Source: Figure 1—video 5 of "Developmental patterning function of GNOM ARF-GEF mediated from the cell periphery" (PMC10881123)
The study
The authors examine where in Arabidopsis thaliana cells the ARF-GEF GNOM (GN), a trafficking regulator needed for developmental patterning, is found and acts. They compare it with its homologue GNL1 and use Brefeldin A (BFA), a chemical inhibitor of sensitive ARF-GEFs including GN.

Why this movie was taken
It belongs to a two-colour set (green, red, merged) from etiolated hypocotyl epidermis of seedlings carrying GNpro:GN-GFP and VAN3pro:VAN3-mRFP (VAN3 is an ARF-GAP), treated with 50 µM BFA for 1 hr. This file is the green channel only, shown in greyscale: brightness reports GN-GFP; VAN3-mRFP is not shown. Imaging is by TIRF microscopy, which detects fluorescence at the plasma membrane and in the cytosol just beneath it. Single panel. The printed clock runs from 00:01 to 01:40 (read as min:s), consistent with the stated 100 frames at 1 s intervals. Scale bar 10 µm.

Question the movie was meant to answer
After BFA treatment, how is the GN-GFP signal distributed near the cell surface, and how does it behave over time?

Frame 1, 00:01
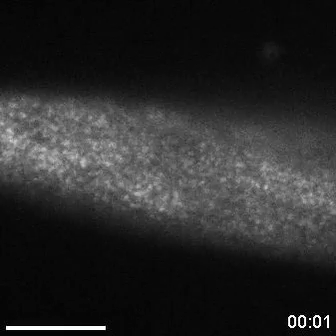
This is the outer surface of an Arabidopsis hypocotyl epidermal cell grown in the dark, where GNOM (GN), tagged with GFP, can be seen only at the plasma membrane and in the thin layer of cytosol beneath it. GN is an ARF-GEF: it makes ARF GTPases swap GDP for GTP, and active ARFs then bind membranes and recruit trafficking effectors. ARF-GAPs such as VAN3, not shown here, promote GTP hydrolysis and end the signal. From work on mammalian relatives such as GBF1, BFA traps the GEF with ARF-GDP in an abortive complex and holds it on membranes (PMC3630886). The movie asks where GN sits at the surface once inhibited, and whether it stays there.

After an hour in BFA, GN is present at the cell periphery as densely packed small foci, many near the resolution limit, over a diffuse background. The foci are spread across the cell surface with patches of higher density, and no large aggregate is visible in this layer. The foci are probably membrane-bound GN and the haze cytosolic GN, though one frame cannot separate plasma membrane from vesicles just below. The dim flanks probably reflect the curved surface leaving the TIRF field. In a mock-treated hypocotyl from the same study, GN foci are sparser and clearly separated on a dim background. BFA therefore probably crowds GN here, although the cells and perhaps the imaging settings differ.

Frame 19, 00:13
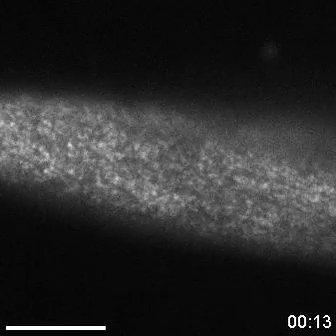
GN stays at the cell surface under BFA, while the pattern of its foci changes over these 12 seconds. GN-GFP still forms a dense field of small foci over haze, with no clear overall loss and no build-up of large aggregates, but most individual foci cannot be matched to those at the start. GN probably reaches and leaves these sites, or they move with membranes just beneath the surface; crowding and focus shifts prevent me from separating these or measuring a lifetime. One brighter cluster stands out for several seconds and is then no longer distinct, which could be a passing compartment or simply overlapping foci.

Around 00:07 the foci blur across the middle of the cell but stay sharp along one flank. That is a focus shift, not GN falling into the cytosol, since the foci return within seconds. It also suggests that they lie in a thin layer following the curved cell surface.

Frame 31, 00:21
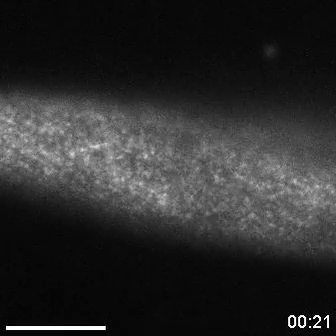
GN stays associated with the cell periphery, and its broader distribution holds while individual foci come and go. A denser band of GN-GFP foci along the lower flank and a sparser zone in the middle of the cell persist through these 8 seconds, although most single foci still cannot be followed. A few brighter foci can, and they stay put. One that had been in the same place since about 00:09 is still distinct at 00:14, fainter at 00:15 and lost by 00:16; another near the lower flank holds its place from 00:13 to 00:17. Neither travels sideways, so GN may be binding and leaving fixed membrane sites, or its membranes may be moving in depth. The softer contrast around 00:17 probably includes another focus shift, so it does not by itself show GN dissociating.

From 00:17 a third focus occupies one spot, and at 00:21 a short streak, nearly 3 µm long, extends on both sides of it. The streak could be an elongated membrane compartment, a moving one smeared during exposure, or neighbouring foci falling in line; a single frame cannot decide. GN still forms no large, lasting aggregate in this layer.

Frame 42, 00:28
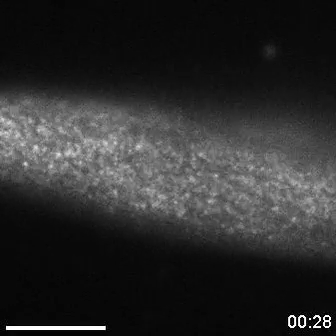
GN keeps to the dense peripheral foci under BFA, and two of its brighter foci now prove to be fixed in place. The streak at 00:21 collapses within a second, leaving a compact GN-GFP focus near its middle, at the spot that has been occupied since 00:17. A second focus, already faint beside the streak, brightens, and by 00:23 the two stand out about 2.5 µm apart. The first keeps its position to within about 0.2 µm until 00:25 and is gone at 00:26, a stay of about 9 seconds; the second is bright at 00:23 and 00:24 and dim from 00:25. Neither moves toward the other or away.

A moving compartment smeared during exposure now looks unlikely, because the focus was there before and after the streak. GN more probably bound for several seconds at a fixed membrane site, while neighbouring foci lined up with it briefly or a short tubule extended from it. The abrupt loss without sideways travel suggests release or movement out of the TIRF layer.

By 00:28 the sparser middle zone noted earlier is less distinct, weakening my suggestion of stable regional capacity, though focus may contribute. GN still forms no large, lasting aggregate here.

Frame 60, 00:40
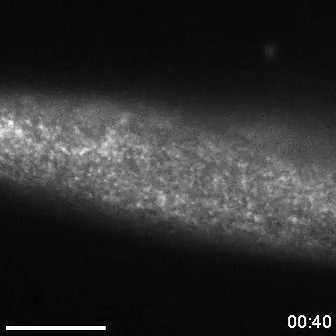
GN is still held in the dense field of peripheral foci, but it is now building up in one part of the cell. The strongest gain is where the denser end of the cell leaves the field: from about 00:27 a patch roughly 2 µm across brightens steadily, from about 1.2 to 1.5 times the cell average by 00:40, while its foci keep changing. Next to it, GN-GFP forms a short clump at 00:34, a loose row of foci by 00:36, and at 00:40 a broken, string-like cluster about 3 µm long. GN may be binding in larger amounts at receptive stretches of plasma membrane, or GN-bearing compartments may be gathering just below it. The string could also be foci falling in line by chance, and this channel cannot identify the membranes.

The foci soften at 00:38 and 00:39 and are distinct again at 00:40. A stationary spot outside the cell is sharpest while they are soft, so this is a focus shift, not GN leaving its sites. The patch was already brightening before that shift, so focus alone does not explain it. GN shows no loss from this layer, so BFA-inhibited GN remains peripheral while its fine pattern keeps reorganising.

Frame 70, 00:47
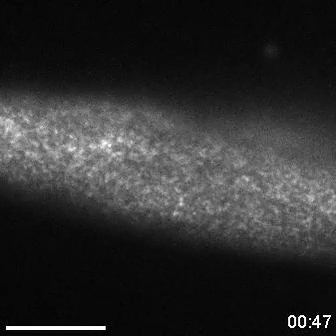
GN remains bound to the cell periphery under BFA, and a second lasting concentration now joins the patch that has been building up since about 00:27. The string-like cluster at 00:40 loses its outline within about two seconds, so it was a brief arrangement rather than a stable tubule or aggregate. Right beside it, GN-GFP rises quickly between 00:39 and 00:41 into a clump 1 to 2 µm across, which stays in nearly the same place through 00:47 although its internal foci change shape from frame to frame. The older patch, at the denser end of the cell, peaks at about 00:41 and stays bright.

GN could be held on slow-moving membrane compartments just beneath the plasma membrane, or be exchanging at patches of membrane that bind it well. Overlap of unresolved foci is still possible, but holding position for six seconds in one case, and about twenty in the other, makes pure chance less likely. A bright knot left from the lower-flank band is still visible at 00:40 and fades by 00:47, so that band was not a fixed domain, though focus may contribute. GN shows no clear overall loss from this layer.

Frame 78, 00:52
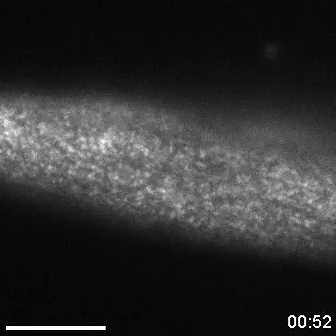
GN is still concentrated in the clump noted at 00:47, which has now held nearly the same position for about 11 seconds while the foci inside it rearrange. It is compact at 00:47, more diffuse at 00:49, split into two or three foci at 00:50, hooked at 00:51 and compact again at 00:52. This persistence makes chance overlap less likely still. It fits a tethered or slow membrane compartment just beneath the plasma membrane, or a membrane patch where GN keeps exchanging, but not an inert aggregate of fixed shape.

Elsewhere GN's associations are briefer. A bright GN-GFP focus is distinct by 00:49, stays in place through 00:50, dims at 00:51 and is lost in a diffuse patch by 00:52. Fading without sideways travel suggests that GN dissociates or its membrane moves deeper, though a small focus change could contribute. BFA-inhibited GN therefore shows both short-lived and longer-lasting concentrations, with no clear overall loss from the periphery.

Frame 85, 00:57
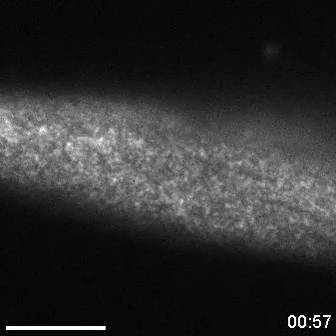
GN's long-lived clump is loosening. It stays at the same site, now about 16 seconds after it was first distinct, but its GN-GFP passes from a compact, bright form at 00:54, through a small ring-like arrangement at 00:55, to a broader patch at 00:56. By 00:57 its core is dimmer, and a thin line of signal links it to a cluster of foci about 3 µm away. The spread is gradual and directed to one side, so the GN is probably on a membrane compartment that is stretching or sending out a tubule beneath the plasma membrane. A chance row of foci remains possible, since the line appears clearly in only this frame.

The older patch at the denser end of the cell has now been enriched in GN for about 30 seconds while its foci rearrange, longer than the clump, and it too begins to weaken by 00:57. In contrast, a short streak nearer the opposite flank is distinct at 00:53 and only a faint focus a second later. BFA-inhibited GN shows no clear overall loss from the periphery.

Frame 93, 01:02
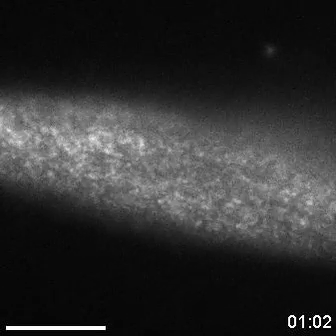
GN's thin linking line does not last, although GN stays concentrated on either side of it. The line at 00:57 is gone by 00:59, when the GN-GFP there forms separate clumps of foci, and it does not return by 01:02. This weakens my suggestion of a stretching or tubulating compartment; a brief alignment of foci, or a very short-lived tubule, fits at least as well.

The clumps are more durable than their shapes. At 01:00 GN lies in three loose groups, and at 01:02 in a broader, uneven chain of patches at roughly the same sites. GN may be exchanging at membrane patches that bind it well, or riding on slow compartments whose membranes rearrange. The older patch at the denser end of the cell, however, falls back almost to its early level by 01:01, ending about 30 seconds of enrichment. It weakens over several seconds and leaves no dense body behind, so GN there was gathered reversibly rather than locked into an aggregate. Bright foci along the lower flank at 00:59 are no longer distinct a second later.

The softer foci at 01:01 and 01:02 coincide with sharpening of the stationary spot outside the cell, so a focus shift, rather than GN dissociation, probably explains them; the patch was already fading before it.

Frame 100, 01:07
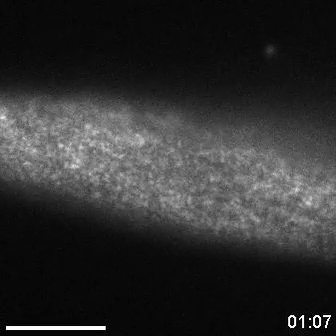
GN's more durable concentrations are now being redistributed within the peripheral layer rather than lost from it. The chain of GN-GFP patches at 01:02 is narrower and more beaded at 01:03, and by 01:05 it has largely broken into scattered foci. One remnant at the end toward the middle of the cell is still recognisable at 01:07, though more diffuse in between. Meanwhile a pair of foci appears by 01:05, about 1.5 µm from the old chain toward the lower flank, and this site carries a loose clump through 01:07.

GN may be leaving some membrane patches and binding others, or its compartments may be fragmenting and shifting sideways. One-second sampling of such crowded foci cannot separate these. The tethered compartment I proposed at 00:52 would therefore have to be temporary. Farther along the cell, a bright focus keeps nearly the same place across these 5 seconds, so sites differ in persistence. BFA-inhibited GN still shows no clear overall loss from the periphery.

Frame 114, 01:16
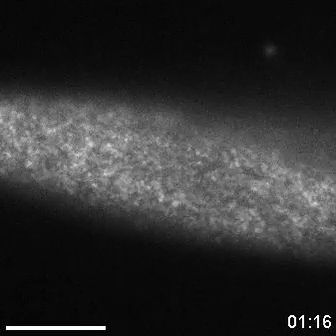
GN keeps returning to the site it occupied from about 01:05, but it does not stay enriched there throughout. The GN-GFP concentration closes into a rounded loop about 1.5 µm across at 01:08. From 01:09 to 01:14 the site as a whole is no brighter than it was before 01:05, although small, short-lived shapes still appear in it: a little patch at 01:11 and a curved band over 2 µm long at 01:13. It gathers into a compact form again at 01:15 and is loose by 01:16.

The spell begun at 01:05 therefore lasts about 4 seconds, followed by some 6 seconds near the usual level and a modest return. GN exchange at a favourable membrane patch would explain this lapse and return, but a slow compartment turning or dipping in the TIRF field would too. The loop alone does not show a vesicle, because neighbouring foci could form it by chance.

Elsewhere the fine foci keep rearranging. Their crisper look at 01:16 may partly be focus, and BFA-inhibited GN shows no clear net loss or gain at the periphery.

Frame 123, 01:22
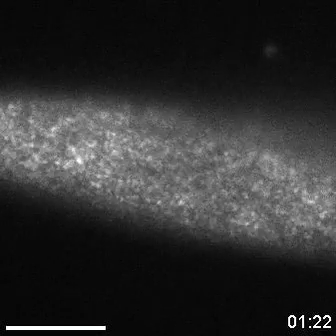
GN returns in strength to the same stretch of the cell periphery that it occupied from 01:05, while neighbouring associations come and go. GN-GFP is loose there at 01:16 and 01:17, then forms a cluster by 01:18 that holds nearly the same position through 01:22 and rises to about 1.4 times the cell average, the highest this site has reached. The cluster is a diffuse clump at 01:19, a pair of short bands at 01:20, and by 01:22 a bright focus with a weaker one about 1 µm away. One bright focus inside it stays put through all of these shapes. GN may be binding in larger amounts at a receptive membrane patch that it uses repeatedly, or a GN-bearing compartment may be settling closer to the plasma membrane. The sharpness of the surrounding foci changes little, so focus is unlikely to explain the gain.

About 3 µm away, a compact focus stays in place from 01:17 to 01:18, weakens at 01:19 and is no longer distinct at 01:20. It shows no clear sideways path, so GN release or movement in depth is likelier than lateral transport. BFA-inhibited GN thus remains peripheral, with lifetimes that differ between nearby sites.

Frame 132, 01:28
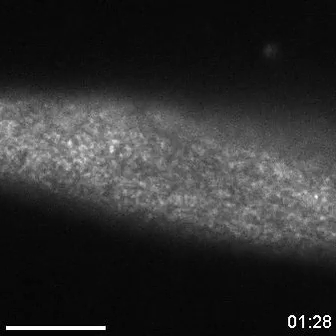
GN's concentration that formed at 01:18 now loosens after about 8 seconds, while a neighbouring site gains GN. The GN-GFP cluster resolves into short, roughly parallel bands at 01:23, a branched patch at 01:24 and a thin, bent row at 01:25, with one bright focus still fixed at its edge. It then loosens at 01:26 and by 01:28 is scattered foci over a broader area, which remains richer in GN than before 01:18. GN is probably leaving a receptive membrane patch piecemeal and partly spreading around it, or its compartment is breaking up or sinking from the plasma membrane. A single rigid aggregate would not change form this way.

About 3.5 µm away, a smaller GN concentration stays in nearly the same place from 01:24 to 01:28, changing from a patch to a hooked form and then a tight pair of foci. No bridge or sideways path between the two is visible, so I would not call this a transfer of GN. Because this site sharpens as its neighbour loosens, focus alone is unlikely to explain the dispersal. BFA-inhibited GN shows no clear overall loss from the periphery.

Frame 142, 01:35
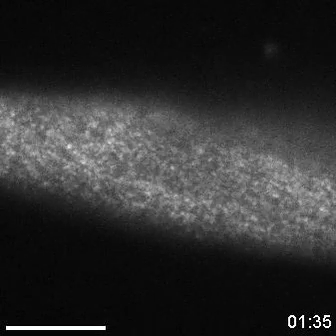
GN leaves one site and comes back to two others, so the same places on the periphery are being used again. The tight pair of GN-GFP foci at 01:28 becomes a weaker, irregular streak at 01:29 and 01:30 and has no distinct successor at 01:31, giving that site about 6 to 7 seconds since 01:24. A neighbouring focus is bright at 01:28 and 01:29, dims at 01:30, and is distinct again at 01:31, 01:32 and 01:35, each time within about 0.3 µm of the same spot. The site that dispersed by 01:28 also gathers GN again, into a bright clump at 01:34. Returning to fixed spots fits repeated GN binding at receptive membrane patches, although a tethered compartment moving in depth would look similar.

At 01:35 a short diagonal row joins the recurring focus to the re-formed site. It might follow cortical membranes or cytoskeleton, but one frame cannot show that. Farther along, the lower flank is again slightly denser in foci than the middle of the cell, a weaker version of the pattern at 00:21, which cell curvature and focus could also favour. BFA-inhibited GN remains peripheral with no clear overall loss.

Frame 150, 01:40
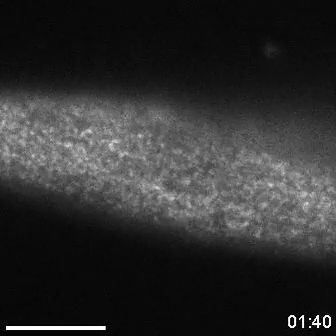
GN ends the recording still concentrated at the cell periphery under BFA, and its association sites again outlast the shapes they take. The diagonal row at 01:35 is no longer distinct by 01:37, so it gives no evidence of a lasting track, although the spot at its head still carries a short band at 01:38. About 4 µm from that head, GN is back at the site it held from 01:24 to 01:30: a small GN-GFP focus at 01:35, weak at 01:36, becomes a clump by 01:38, a short band at 01:39 and a branched cluster at 01:40. Two other foci are briefer: one in the lower-flank band is bright at 01:38 and 01:39 and weaker at 01:40, while another peaks only at 01:39. Repeated use of the same spots makes GN exchange at receptive membrane patches the likelier reading, though slow compartments moving in depth remain possible.

Over the 100 seconds, inhibited GN shows no net loss; its signal ends about 10% higher than it began, which focus or illumination could explain. Its largest concentration, about 2 µm across, dispersed after some 30 seconds. BFA therefore neither clears GN from this layer nor visibly freezes its pattern, but this channel cannot identify the membranes or show whether GN is active.

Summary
GNOM (GN) loads ARF GTPases with GTP at membranes, and ARF-GAPs such as VAN3 end that signal. In mammalian relatives, BFA traps the GEF with ARF-GDP in an abortive complex and holds it on membranes (PMC3630886). In this cell, after an hour in BFA, GN-GFP occupies the periphery from 00:01 to 01:40 as crowded fine foci over a haze that is probably cytosolic GN. Most foci cannot be followed for more than a few seconds, but some brighter ones stay within about 0.2 µm for 5 to 9 seconds and vanish without sideways travel, as at 00:09–00:15 and 00:17–00:25. Larger concentrations last longer. One, at the edge of the field, builds from about 00:27, peaks near 00:41 and fades by about 01:00; another is distinct from 00:41 to 00:57, with loose groups there until 01:02. A third site is used repeatedly, at 01:05–01:08, most strongly at 01:18–01:25, and again at 01:34. Elongated arrangements at 00:21, 00:40 and 00:57 are lost within about two seconds. GN is probably exchanging at receptive membrane patches, or riding on tethered compartments that change shape or depth. Brief softening, as around 00:07, 00:38 and 01:01, is mostly focus drift, not GN dissociation.

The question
The movie answers the question partly. It shows clearly that BFA-treated GN-GFP is distributed across the cell surface as dense fine foci over haze, with no net loss and no large, lasting aggregate in this layer; 00:01, 00:40, 01:22 and 01:40 show this. The signal rises by about 15% to 01:01 and ends about 10% above its start, which focus or illumination could explain. Its behaviour is also partly clear: the overall peripheral association persists while foci rearrange, and local concentrations last from about 5 to 30 seconds (00:27–01:00, 00:41–00:57, 01:18–01:25). In a mock-treated hypocotyl from the same study, GN foci are sparser and well separated, while a second BFA-treated hypocotyl is crowded like this one. BFA therefore probably increases GN's crowding at the surface. One movie of each cell cannot measure how much, nor whether GN's lifetimes change, because crowding, focus shifts and 1 s sampling break up the tracks. The membranes, VAN3 overlap and GN activity are not visible in this channel.

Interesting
1. GN sites outlast their shapes and are used again, as at 01:05–01:08, 01:18–01:25 and 01:34. This could mean repeated binding at favourable patches or a tethered, deforming compartment. I am fairly sure of the persistence and return, but unsure of the cause. Faster TIRF with sparse photoactivated GN, plus FRAP of single sites, would separate exchange from a moving compartment.

2. GN's pattern keeps changing although BFA should stall its reaction and hold it on membranes. Stalled complexes may still exchange, their membranes may move, or some GN may escape inhibition. I am confident of the rearrangement, with low confidence in any explanation. Comparing untreated cells, a BFA dose series and BFA-resistant GN, with FRAP in each, would test this.

3. GN foci are not scattered evenly. When 15 seconds are averaged, as over 00:46–01:00, narrow GN-poor lines several micrometres long run roughly along the cell, and some keep their place between averages. Cortical microtubules, endoplasmic reticulum or relief of the cell wall might exclude GN or hold the membrane away. I am moderately sure of the alignment, but not of its cause. Imaging GN with a microtubule marker and a uniform plasma membrane marker, then depolymerising microtubules, would test this.

